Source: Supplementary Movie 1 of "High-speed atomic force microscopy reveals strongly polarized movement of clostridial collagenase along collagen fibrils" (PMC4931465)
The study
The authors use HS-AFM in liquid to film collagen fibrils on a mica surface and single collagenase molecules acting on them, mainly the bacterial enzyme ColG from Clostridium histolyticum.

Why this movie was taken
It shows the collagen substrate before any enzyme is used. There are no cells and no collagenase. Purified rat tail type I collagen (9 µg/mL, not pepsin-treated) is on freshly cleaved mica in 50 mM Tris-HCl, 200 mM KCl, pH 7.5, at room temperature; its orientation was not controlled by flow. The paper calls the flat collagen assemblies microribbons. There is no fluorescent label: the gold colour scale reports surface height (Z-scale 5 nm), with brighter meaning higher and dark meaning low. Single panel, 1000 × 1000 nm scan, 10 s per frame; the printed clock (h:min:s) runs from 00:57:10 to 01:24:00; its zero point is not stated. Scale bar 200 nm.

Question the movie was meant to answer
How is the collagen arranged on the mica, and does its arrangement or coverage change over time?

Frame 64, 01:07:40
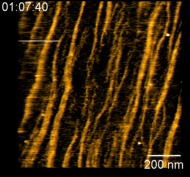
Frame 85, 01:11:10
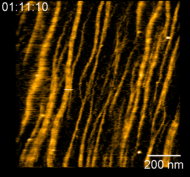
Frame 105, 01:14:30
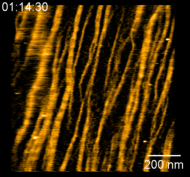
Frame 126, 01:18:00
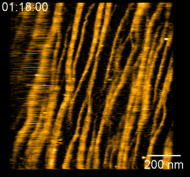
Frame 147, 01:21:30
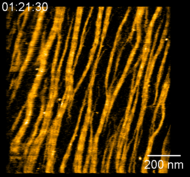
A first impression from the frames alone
A tall particle appears to cap a growing ribbon and later marks the arm of a loop. A tall spot is present by frames 64-65, when the ribbon above it is still faint. The ribbon then thickens but stops at the spot through about frame 93. When the gap is bridged, around frames 97-102, the link is thin and kinked rather than full width. A small loop later opens there, with a spot still on its left arm. This fits a particle that blocks end growth or in-register packing, forcing collagen to detour and leaving a lasting defect. The spot could instead be an aggregate that seeded the ribbon. Capping and seeding are both inference.

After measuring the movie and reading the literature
Mobile speck not shown to cap collagen ribbon
A small bright speck lies near one paused collagen ribbon end and later beside one small loop, but in 18 of 23 measurable frames the ribbon extended at least 25 nm past it, so blocking is not supported, although with a single site a weaker hindrance cannot be excluded.

What speaks against certainty comes first. There is one site, the decisive experiment (particle-free collagen) cannot be run, and neither other movie opened shows growing ends.

The first reader saw a tall particle stop a collagen ribbon, force a thin detour and leave a loop. Most of the sequence is there. A compact spot appears near the top right of centre at frame 64, before the ribbon above it is strong. The gap below stays open until about frames 96-100, is closed by a narrow strand, and a loop with a spot on its left arm is visible from about frame 130.

The capping itself is not supported. With blur kept from leaking along the ribbon, the end lies at least 25 nm past the spot in 18 of 23 measurable frames from 71 to 96, including 8 of 8 in frames 81-88. In the other five it lies at the minimum the search allows. The averaged height tapers through the spot without a step. The spot also moves: 30-50 nm to the right in frames 89-90, while the end stays beyond its former row and does not advance. It is about ribbon height, not unusually tall.

The lower ribbon's facing end, with no spot recognised at it, is free over the same period, though its exact position depends on the measure. Three of three scorable particles have ribbon on both sides. One loop, mid-left, formed without a strong spot; a second candidate has a spot at its fork and is withdrawn, and my automatic loop count failed. In the focal loop the main ribbon ends to the right of the spot with regular bands.

Two measurements lean towards hindrance: height below the spot is 0.4-0.5 of that above, and end and spot rows correlate at 0.52 across 23 frames, partly by construction. Partial hindrance therefore remains possible.

My reading, inferred, is a weakly attached particle near a pausing end, with the gap bridged between misaligned ribbons and later filling on the straighter side. The authors report such slow particles in enzyme-free preparations. PMC8477367 describes standstill, veering, bridging and merging with band realignment on mica. What is seen is a moving spot near one paused end and one loop; what it does to growth is untested.

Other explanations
1. Capping or roadblock, including partial hindrance (about 12%). For: timing, closeness, lower height below, row correlation, and 5 of 23 frames with the end at the search minimum. Against: 18 of 23 frames overshoot; the end does not advance in frames 89-90; the facing end also waits; A, D and F (3 of 3) have ribbon on both sides.

2. Seeding by an aggregate (about 5%). For: the spot precedes the strong ribbon. Against: the upper ribbon brightens from the top down and reaches the spot around frames 68-72 (kymograph).

3. The spot is ribbon structure, at least late: an overlap band or small knot (about 10%). For: from frame 97 its row (y=29) matches a band of the neighbouring arm (y about 28), and band crests give similar detector values. Against: it was off the ribbon in frames 58, 89 and 90.

4. Tip disturbance or scan artefact (about 3%). Persistence over about 100 frames argues against pure artefact; tip pushing of the particle is untested. Early and late spot being one particle is plausible, not proven: single-frame jumps reach about 50 nm.

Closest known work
Nearest: PMC8477367 (opened), HS bimodal AFM of type I collagen growing on mica. Same: ends veer, enter a standstill phase, bridge gaps, merge with neighbours and realign D-bands. Differs: bovine collagen, PBS with 300 mM KCl, axial growth tracked, no particle at an end in the passages read. Left as new: only a possible particle effect at one site, not established.

PMC4931465 (source, opened in passages): same movie; particles and stepwise lateral growth reported; no capping.

PMC12912973 (passages read): RolA rodlet ends alternate growth and pause, and some stop on collision with another rodlet. Different protein.

PMC2887488 (search opening only): fractured collagen fibril ends nucleate tip growth. Cisneros 2006 and Jiang 2004, cited by the source, not opened.

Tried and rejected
- Automatic loop count: failed its positive control, since it missed the focal loop (0, 2 and 1 holes in three epochs), so its counts are not used. The one late hole, right-low, has a strong spot on its rim (244) at a lower fork. I therefore withdraw it as a particle-free loop; only the mid-left loop (frames 86-118, maximum 117) remains, scored by eye plus detector.
- Left ribbon end near (24,122): also pauses but carries a bright knob, so not a clean control; it could even be a second case like the focal one.
- Particles B and C: surroundings too crowded to score.
- Spot census: also picks up D-band crests, so no capped-versus-free rate.
- Correlations in a check: confounded by the search starting 3 px below the spot; not used as proof either way.
- Absolute D period: 53-57 nm on usable ribbons, below 67 nm; only regularity used.
- Searches for particle-capped collagen ends found none.

